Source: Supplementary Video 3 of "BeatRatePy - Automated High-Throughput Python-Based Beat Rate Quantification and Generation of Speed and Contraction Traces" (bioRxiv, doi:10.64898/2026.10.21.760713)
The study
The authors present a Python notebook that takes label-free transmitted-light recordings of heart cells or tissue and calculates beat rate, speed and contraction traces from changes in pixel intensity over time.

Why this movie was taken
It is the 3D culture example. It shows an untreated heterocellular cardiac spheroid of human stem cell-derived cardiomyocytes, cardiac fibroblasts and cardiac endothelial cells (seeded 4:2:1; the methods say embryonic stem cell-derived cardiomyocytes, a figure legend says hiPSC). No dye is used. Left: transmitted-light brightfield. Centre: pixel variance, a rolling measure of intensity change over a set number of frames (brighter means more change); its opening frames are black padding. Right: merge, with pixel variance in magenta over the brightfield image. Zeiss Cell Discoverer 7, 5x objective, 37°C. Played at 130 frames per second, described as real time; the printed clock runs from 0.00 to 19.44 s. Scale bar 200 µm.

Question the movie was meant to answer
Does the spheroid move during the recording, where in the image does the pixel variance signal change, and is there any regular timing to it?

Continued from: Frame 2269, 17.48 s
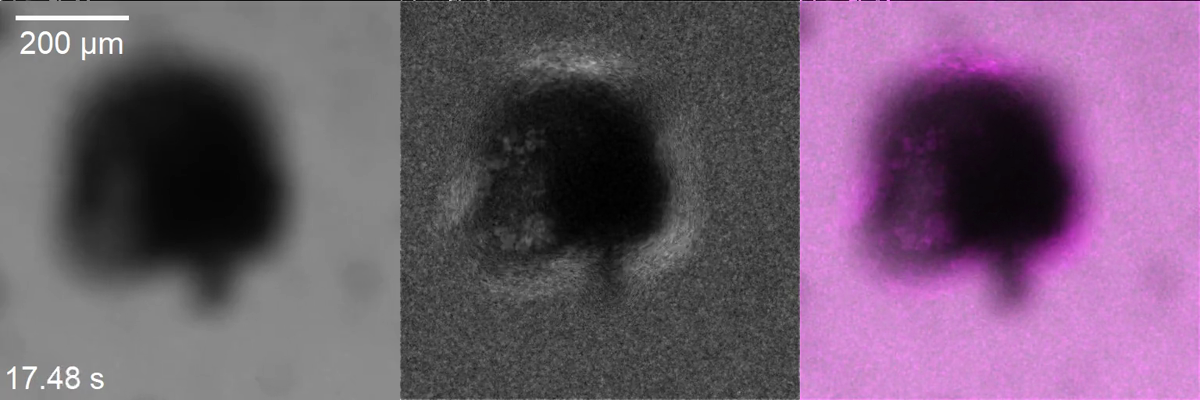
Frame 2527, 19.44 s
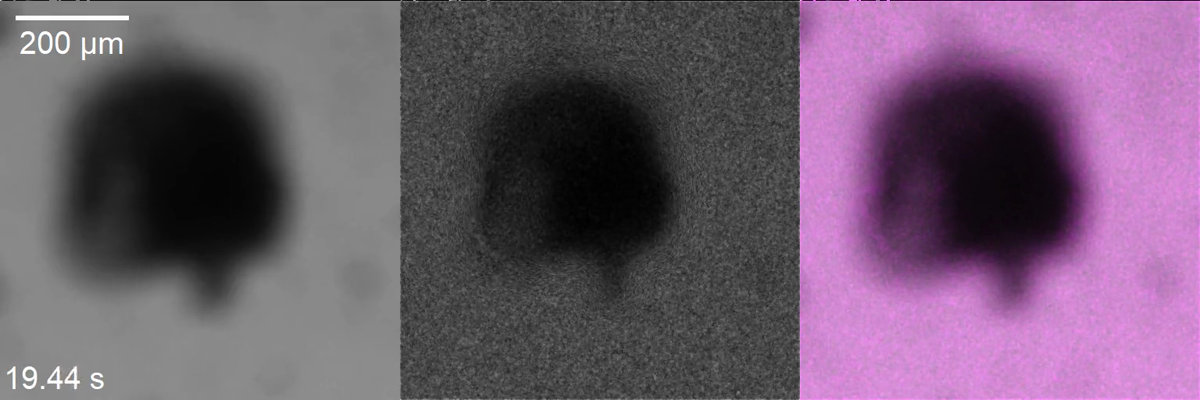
The spheroid ends the recording almost back at rest after two more beats, starting near 17.98 and 18.83 s. In the last it is quiet from 18.63 to 18.81 s, is fully shortened by about 18.96 s, shows its variance lull near 19.1 s as the margins start back, relaxes with weaker variance at 19.25-19.33 s and is near background all round by 19.44 s.

The whole movie holds 23 beats, on average 0.852 s apart (70 per minute), with intervals staying within about 0.02 s of that mean. Each moves the margins out and back once, in the same directions and by nearly the same amount, with no drift in resting outline. The simplest explanation is self-paced cardiomyocytes, coupled by gap junctions, cycling calcium steadily while elastic matrix restores shape. Motion alone cannot confirm the calcium or electrical steps, separate the cell types' roles, or show what the opaque core does.

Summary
This cardiac microtissue beats spontaneously and steadily. In such tissue, gap junctions generally spread action potentials between cardiomyocytes, calcium lets myosin pull on actin, and calcium removal lets the tissue relax against elastic matrix. Here only the resulting motion is visible.

Each beat is one out-and-back movement of a few micrometres. The upper margin and the flank beside the paler lobe move outward while the underside and opposite flank move inward; the tissue holds, then every edge returns. Shortening takes about 0.1 s, relaxation about 0.2 s, and a rest follows. In the variance map this gives a strong burst, a lull, a weaker burst and quiet, slightly delayed by the rolling window. The first beat is already under way by 0.15 s, before the map begins. The next starts near 0.94 s, holds to about 1.12 s and is back at rest by 1.46 s. There are 23 beats, about 0.85 s apart, or 70 per minute. The last starts near 18.83 s and has almost returned by 19.44 s. Stroke size and resting outline hold steady, so pacemaking, calcium cycling and recoil are probably stable.

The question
Yes, the spheroid moves throughout, by displacements too small to follow by eye but measurable at its edges. Variance changes at the top, flanks and underside and in patches of the paler lobe (1.35 and 10.63 s), and returns near background at rest (19.44 s). The opaque core stays dark, which cannot show whether it contracts. Timing is regular: the pairs of bursts recur every 0.85 s, within about 0.02 s, with members roughly 0.28 s apart.

The movie clearly answers whether, where and how regularly motion occurs. Variance has no sign, but the edges move one way in the first burst and back in the second, so each pair is one beat and coupled double beats are excluded. That the fast movement is shortening is inferred from its speed and the stable rest. For comparison, spheroids built from the same three cell types in the same proportions beat spontaneously at 54 ± 5 per minute (PMC4922542).

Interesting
First, the flank beside the paler lobe settles last in every relaxation, about 30 ms after the top (1.46, 16.82 s), and both flanks trail the top by about 20 ms during shortening. Softer, matrix-rich tissue, geometry or slower local calcium removal could explain it. The lag is secure, its cause is not; calcium imaging with regional stiffness mapping would separate them.

Second, the beat is not an even squeeze: the silhouette's area changes by less than about 1%, while the tissue shifts toward one side and deforms. The bud beneath follows by only about 1 µm, less than the neighbouring lower margin, and its tip stays near background in the map. Uneven fibre orientation, attachment to the well or movement in depth could explain the asymmetry; a bud poor in cardiomyocytes could explain its weak motion. Imaging in three dimensions and staining for troponin T, vimentin and CD31 would test these.

Third, intervals and stroke sizes are nearly constant, with no alternation of strong and weak beats. A dominant pacemaker region in well-coupled tissue could explain this. Regularity is certain over these 19 s, its source is a guess; voltage mapping, and blocking gap junctions or pacemaker current (ivabradine), could test it.

